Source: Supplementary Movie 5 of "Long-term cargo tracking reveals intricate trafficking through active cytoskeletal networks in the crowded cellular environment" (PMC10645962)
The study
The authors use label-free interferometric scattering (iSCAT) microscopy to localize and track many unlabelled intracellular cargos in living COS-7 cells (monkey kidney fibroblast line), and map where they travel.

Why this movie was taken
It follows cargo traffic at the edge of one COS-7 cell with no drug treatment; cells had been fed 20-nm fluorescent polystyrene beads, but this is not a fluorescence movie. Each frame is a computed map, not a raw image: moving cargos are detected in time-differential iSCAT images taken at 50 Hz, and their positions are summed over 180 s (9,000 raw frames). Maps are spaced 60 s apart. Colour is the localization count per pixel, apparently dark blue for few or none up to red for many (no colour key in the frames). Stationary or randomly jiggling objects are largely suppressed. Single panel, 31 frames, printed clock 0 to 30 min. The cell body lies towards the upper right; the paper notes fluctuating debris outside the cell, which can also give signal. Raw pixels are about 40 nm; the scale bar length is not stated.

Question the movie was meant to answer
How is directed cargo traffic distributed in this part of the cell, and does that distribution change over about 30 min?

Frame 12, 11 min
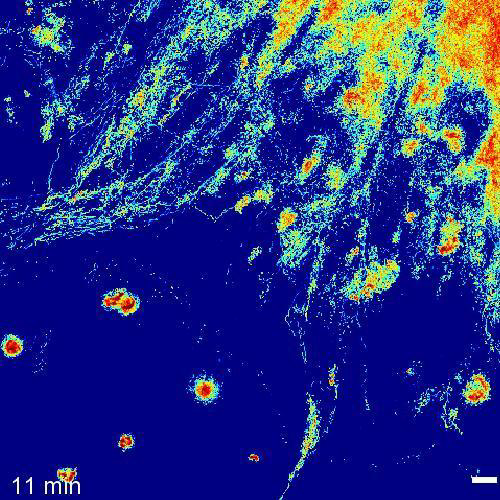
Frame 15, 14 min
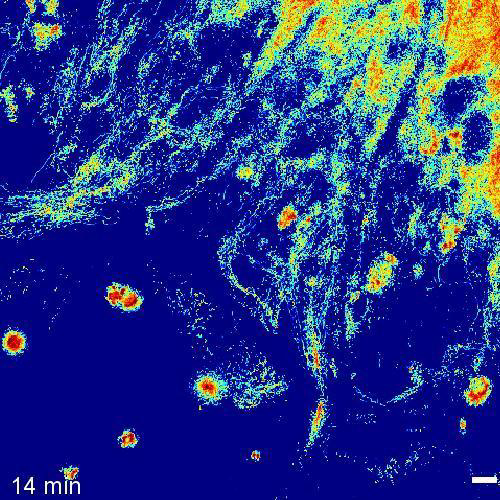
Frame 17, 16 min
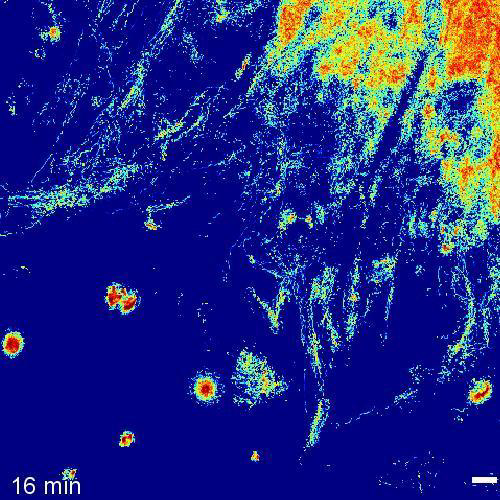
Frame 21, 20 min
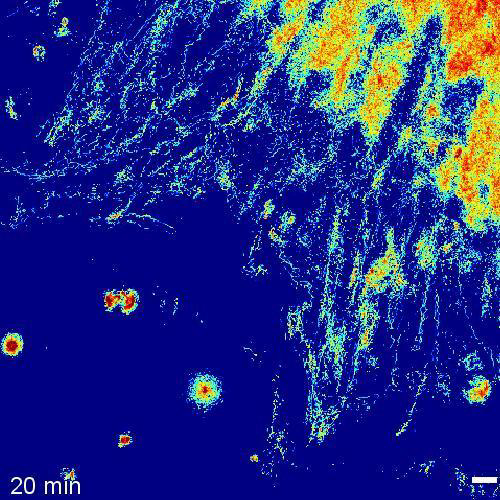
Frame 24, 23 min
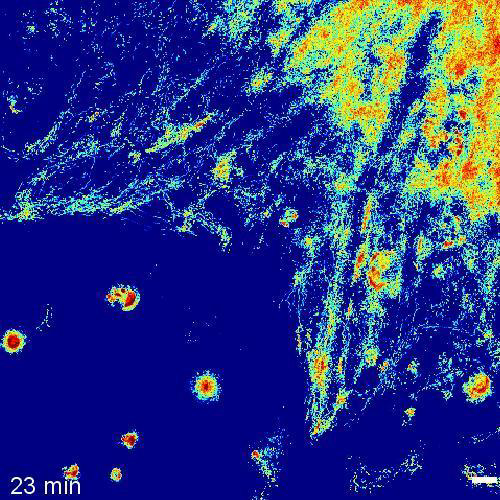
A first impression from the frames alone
Peripheral traffic clears and refills repeatedly, with the two extensions out of step. Seen: the periphery clears at 14-17 min while the inner zone becomes denser with a steep outer border. The tapering extension refills by 18-20 min while the marginal one stays sparse until about 23 min. Both thin again near 26 min, and the wedge recovers first. Outside debris fades much less. Inference: local gating (microtubule loss and regrowth, local motor engagement or cytoplasmic thickness) fits better than one cell-wide supply pulse, although the 14-17 min clearing is nearly cell-wide. Two or three episodes in one cell do not establish a rhythm.

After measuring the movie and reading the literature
Cell-edge traffic "waves" keep time with image drift
In this one cell, cargo traffic at the edge seems to empty and refill, but it keeps time with a roughly 9-minute wobble shared by debris outside the cell, so the maps cannot be read as the cell gating its traffic; a change of focus combined with the detection rule is the likely but untested cause.

The first reader asked whether cargo traffic at the edge of a COS-7 cell empties and refills, with two extensions taking turns as if each had its own gate. The tests that would settle the cause (a focus record, raw images, detections at a fixed threshold) could not be run.

In this one cell the emptying and refilling is there. Between minutes 13-14 and 17-18 the occupied area falls by 45% in the tapering wedge and 68% in the marginal extension, returns by minute 23, falls by 27 and rises by 30. The inner zone does the opposite (r=-0.78, p=0.004). The taking of turns is not there: the extensions match best at zero lag (0.77), and half-refill times differ by 0.7-1.9 min, less than the 3-min window. They do differ in the size of the last recovery.

Debris outside the cell argues against gating. Five of five objects move up and down with a period of 8.5-9.25 min. Marginal traffic follows that motion (0.82), as do the wedge (0.74) and mid zone (0.80); the inner zone opposes it (-0.75). The signs hold in both parts of the movie and with each object as sole reference.

I infer, without having seen it, that the wobble marks a change of focus. Interferometric contrast depends on axial position, so thin margin and thick interior would gain and lose detectability differently. Cargos are also picked by an intensity percentile. If applied per image, more signal inside leaves less for the edge. In agreement, the estimated total varies by 4% and the periphery by 23%.

Much speaks against drift as the whole story. The wedge tip ignores it and runs against it early (-0.72), in line with the real packets shown in Supp. Fig. 9. The base of the wedge and the upper-left fan are not significant; three of five debris objects do not change size with the motion; some parts of the cell do not shift with it. A third to a half of the variance remains, and the inner-outer trade survives removal of drift (-0.52), which points to threshold competition or to biology. A temperature cycle acting on motors and stage is not excluded.

The paper shows the first disappearance as dispersal of packets. Figs. 1-4 and Supp. Figs. 6, 9, 10, 14 and 20 show no later cycle and no drift correction. Movies 6 and 7 cannot decide. I rate imaging and detection artefact as main cause at about 70%.

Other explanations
1. Local gating (microtubule loss and regrowth, motors, thinning): about 12% as main cause. For: unequal recovery by f31 (wedge 91%, marginal tip 21%), structured difference between extensions, and an edge that changes shape (Supp. Fig. 10). Against: zero lag between extensions; both follow debris outside the cell. Untested: no tubulin label or tracks.

2. Cell-wide supply pulses: about 6%. For: synchrony. Against: shared rhythm with outside debris; inner zone opposed at lag 0.

3. Real temperature cycle acting on motors and stage together: about 7%, not excluded; temperature not recorded in what was read. Against: inner zone opposed.

4. Percentile competition driven by real inner-zone activity, without focus change: a serious variant, since the inner-outer trade remains after removing drift (partial r=-0.52). Against as sole cause: it does not move debris. An artefact for the edge all the same.

5. Packet arrival and dispersal (the paper's account): surely contributes. Supp. Fig. 9 shows individual cargos in 3 packets at 362-569 s, and the wedge tip peaks at f9-10 against the drift. It does not explain synchrony across the periphery.

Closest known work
Nearest: PMC10645962 (opened): same movie; packets reach the edge and disappear. Left as new: the later cycles and their link to debris drift, which is a technical caution and not biology.
PMC10081331 (opened, passages): iSCAT contrast is modulated by axial position and Gouy phase and reverses through focus. Same principle as the proposed cause; no cargo density maps.
PMC11544927 (opened, passages): interferometric point-spread function changes with focal plane. Same principle; nanoparticles.
PMC7710357 (search abstract only): vesicle delivery to the periphery depends on kinesin type and fresh microtubule ends; no repeated clearing described there.
No paper found on out-of-step clearing at cell edges (titles and abstracts only).

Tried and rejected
- Registration of adjacent maps: rejected, they share 120 of 180 s and lock to zero shift (slope 0.04-0.10). Lag-4 shifts recover debris drift (controls B 0.91, C 0.95).
- Debris brightness as sole detection control: objects disagree.
- Asynchrony as a time lag: best lag 0.
- Drift as the sole cause of the inner-outer trade: rejected, partial r=-0.52 remains.
- Drift as cause of the wedge-tip signal at f9-10: rejected (r=-0.72 in f1-16).
- Block-by-block map: weak at the edge (median r about 0.25), negative in the densest blocks (-0.44).
- Movies 6 and 7 as controls: inconclusive.
- Not runnable: fixed-threshold detection, focus measurement, 30-s windows.

